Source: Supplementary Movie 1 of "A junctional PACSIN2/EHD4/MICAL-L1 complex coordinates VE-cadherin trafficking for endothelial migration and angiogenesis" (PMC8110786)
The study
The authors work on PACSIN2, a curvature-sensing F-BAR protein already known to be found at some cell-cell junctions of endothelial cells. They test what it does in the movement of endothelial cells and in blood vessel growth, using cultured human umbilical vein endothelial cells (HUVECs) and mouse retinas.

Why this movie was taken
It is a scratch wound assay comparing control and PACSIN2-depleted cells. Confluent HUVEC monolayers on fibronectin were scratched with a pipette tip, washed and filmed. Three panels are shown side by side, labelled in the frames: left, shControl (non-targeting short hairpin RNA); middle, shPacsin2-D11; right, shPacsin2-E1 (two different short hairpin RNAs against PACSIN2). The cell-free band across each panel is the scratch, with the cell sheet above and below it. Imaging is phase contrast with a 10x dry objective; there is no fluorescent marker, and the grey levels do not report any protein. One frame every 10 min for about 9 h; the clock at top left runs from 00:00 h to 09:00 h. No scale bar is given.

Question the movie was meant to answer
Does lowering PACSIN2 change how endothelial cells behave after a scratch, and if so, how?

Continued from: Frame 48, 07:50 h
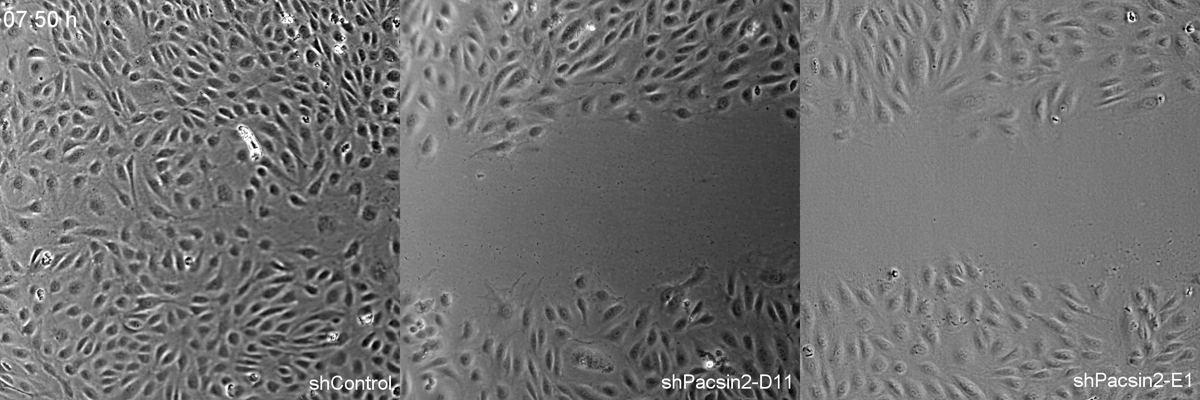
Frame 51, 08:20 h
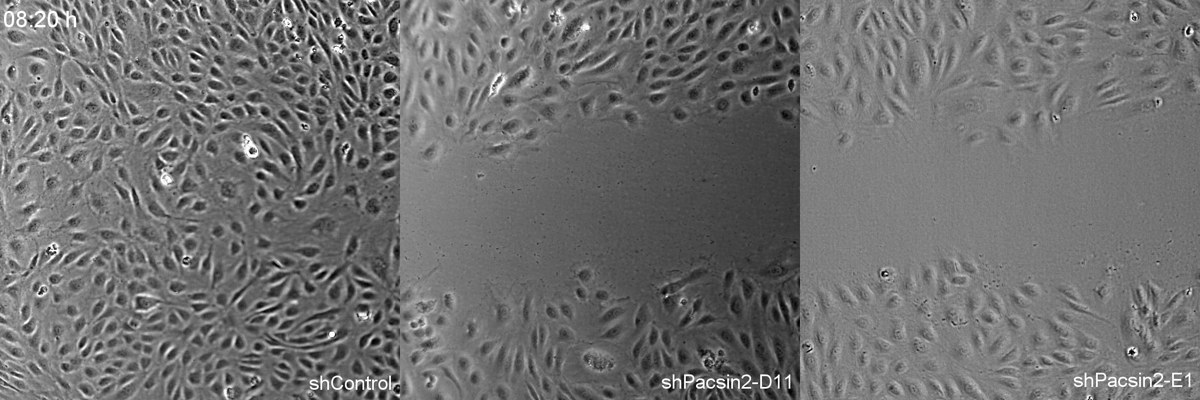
The control sheets are now filling the last space mainly by short body movements on both sides. Upper-border cells beside the flat disc-shaped cell shift into the gap and lower-border cells edge up slightly, while the disc barely moves. Farther along, a dark spindle cell slides steadily into its gap-directed process, probably because its front grip holds against actomyosin pull. Next to it, a former lower-front leader, now surrounded by other cells, still holds a long process stretched along the closing gap without following it.

Between 07:50 and 08:00 h a control cell near the closing front blebs abruptly, then compacts, probably dying; its neighbours stay close around it. The older blebbing cell shortens further.

Both PACSIN2-depleted fronts still creep slowly. D11's branched border cell keeps its arms, fainter at 08:20 h, above a thin lamella, but its body does not advance, which suggests protrusion with little traction. A D11 upper-sheet cell becomes bright and elongated by 08:20 h, with division or death unresolved.

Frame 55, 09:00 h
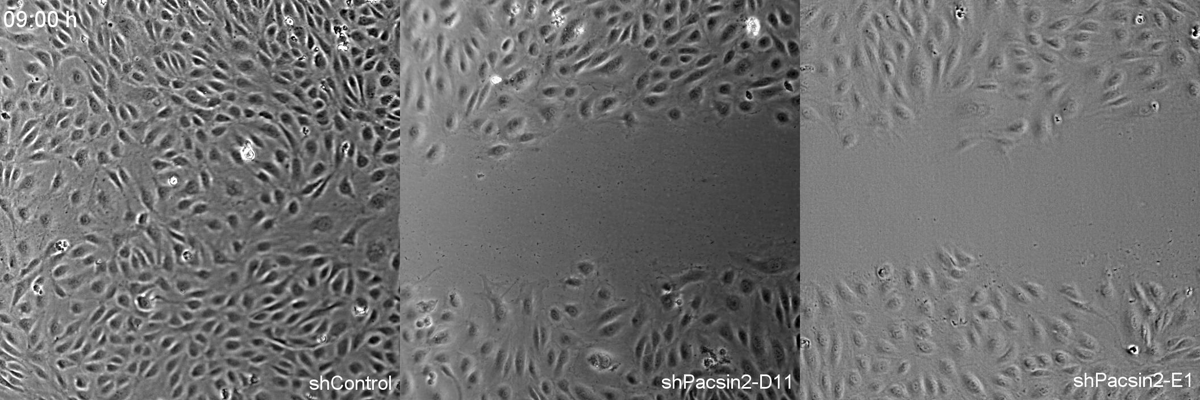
The control sheet is finishing closure by meeting cells from the other side and reshaping at those contacts, and its front rows have slowed to about a quarter of their earlier pace. No continuous bare strip remains, though phase contrast cannot show whether junctions have formed. In the last space, a former lower-front leader draws in its long process within about 20 min while its body barely moves, so its tip probably let go without traction; loss of free space or contact with neighbours could explain that. A dark spindle neighbour advances mainly by 08:30 h, then rounds abruptly at 09:00 h with a dark bar inside a bright halo. That looks most like mitotic entry, though no daughters are seen before the movie ends. The cell that blebbed before 08:00 h shrinks to a small bright sphere, consistent with death, and its neighbours stay close.

Both PACSIN2-depleted gaps remain wide, about two thirds of their starting width in D11 and slightly more in E1. D11's branched border cell still carries its arms without body advance. D11's bright upper-sheet cell condenses without producing daughters, favouring death. Two hairpins agree on poor front advance without widespread sheet breakup, supporting a role for PACSIN2 in migration, but unequal density and starting gap width leave the size of the effect and its mechanism uncertain.

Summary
HUVECs freed from neighbours on one side polarise toward the gap. As known from other endothelia, actin drives protrusion, integrin adhesions give grip, actomyosin pulls the body, and VE-cadherin junctions couple cells. Control cells advanced as a sheet from the first hour: front rows moved about half a body length per hour, and cells a few rows behind kept nearly the same pace until about 06:30 h. Ahead of them, leaders sent out long processes; some bodies followed, while many processes retracted without traction, and visible leader–follower strands came and went. By 04:50 h several controls stood apart within the gap, and from about 05:30 h one leader from the lower sheet touched the opposite border. Movement then slowed as the space filled, and no continuous bare strip remained at 09:00 h.

PACSIN2-depleted cells stayed attached, formed some processes and sometimes divided. Their fronts crept forward throughout: between 00:00 and 09:00 h the gap narrowed by about a third in D11 and by a quarter to a third in E1, with a few loosely connected cells at the margins late on. Migration was slowed, not abolished. Deaths by abrupt blebbing occurred in control and D11.

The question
Lowering PACSIN2 is associated with slower wound closure, which the movie shows clearly; why it is slower, it answers only partly. The difference is present in the first hour. Over the first 4 h 20 min, cells near the knockdown margins moved at about half the control's speed, and only about 40 to 50% of their movement was net motion toward the gap, against 70 to 80% in the control. Their net advance was therefore only about a third. So both speed and directional guidance appear reduced, in follower rows as well as at the margin. Wider starting gaps do not explain this, because the knockdown edges also advance less in absolute distance. Two hairpins agree, which makes an off-target effect less likely. Both knockdown sheets start roughly a third sparser, which remains a confound. Yet E1, if anything the sparser, is not slower than D11, and in epithelial MDCK sheets larger, less crowded cells move faster [PMC5990758]. There is one field per condition. In earlier work PACSIN2 restrains VE-cadherin internalization at the trailing end of pulled junctions [PMC4947187], so poor leader–follower coupling is plausible, but failed traction, coupling and junction trafficking cannot be separated in phase contrast.

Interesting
First, control followers move almost as fast as the front from the start, before any visible leader–follower strand. Leaders may steer more than they tow; alternatively followers crawl by themselves or relax out of a crowded sheet. The movement is clear, the cause a guess. Ablating leaders, with traction microscopy at matched densities with and without PACSIN2, would test it.

Second, some scattered control leaders become flat discs (05:40 to 06:30 h), and may be stepping stones that lose polarity near opposing cells. The shapes are clear; the function is a guess. Deep in the sheets, cell bodies also become less elongated by 09:00 h, but this happens in both knockdowns as well as the control, so it cannot by itself explain closure. Imaging VE-cadherin and Rac activity would test whether contact resets polarity.

Third, a blebbing control cell rounded, then re-extended along its old axis (06:10 to 06:20 h), while the surrounding sheet stayed intact. Residual adhesions may survive during dying. The re-extension is clear; death is likely but unproven. A caspase reporter with labelled junctions and focal adhesions would test this.

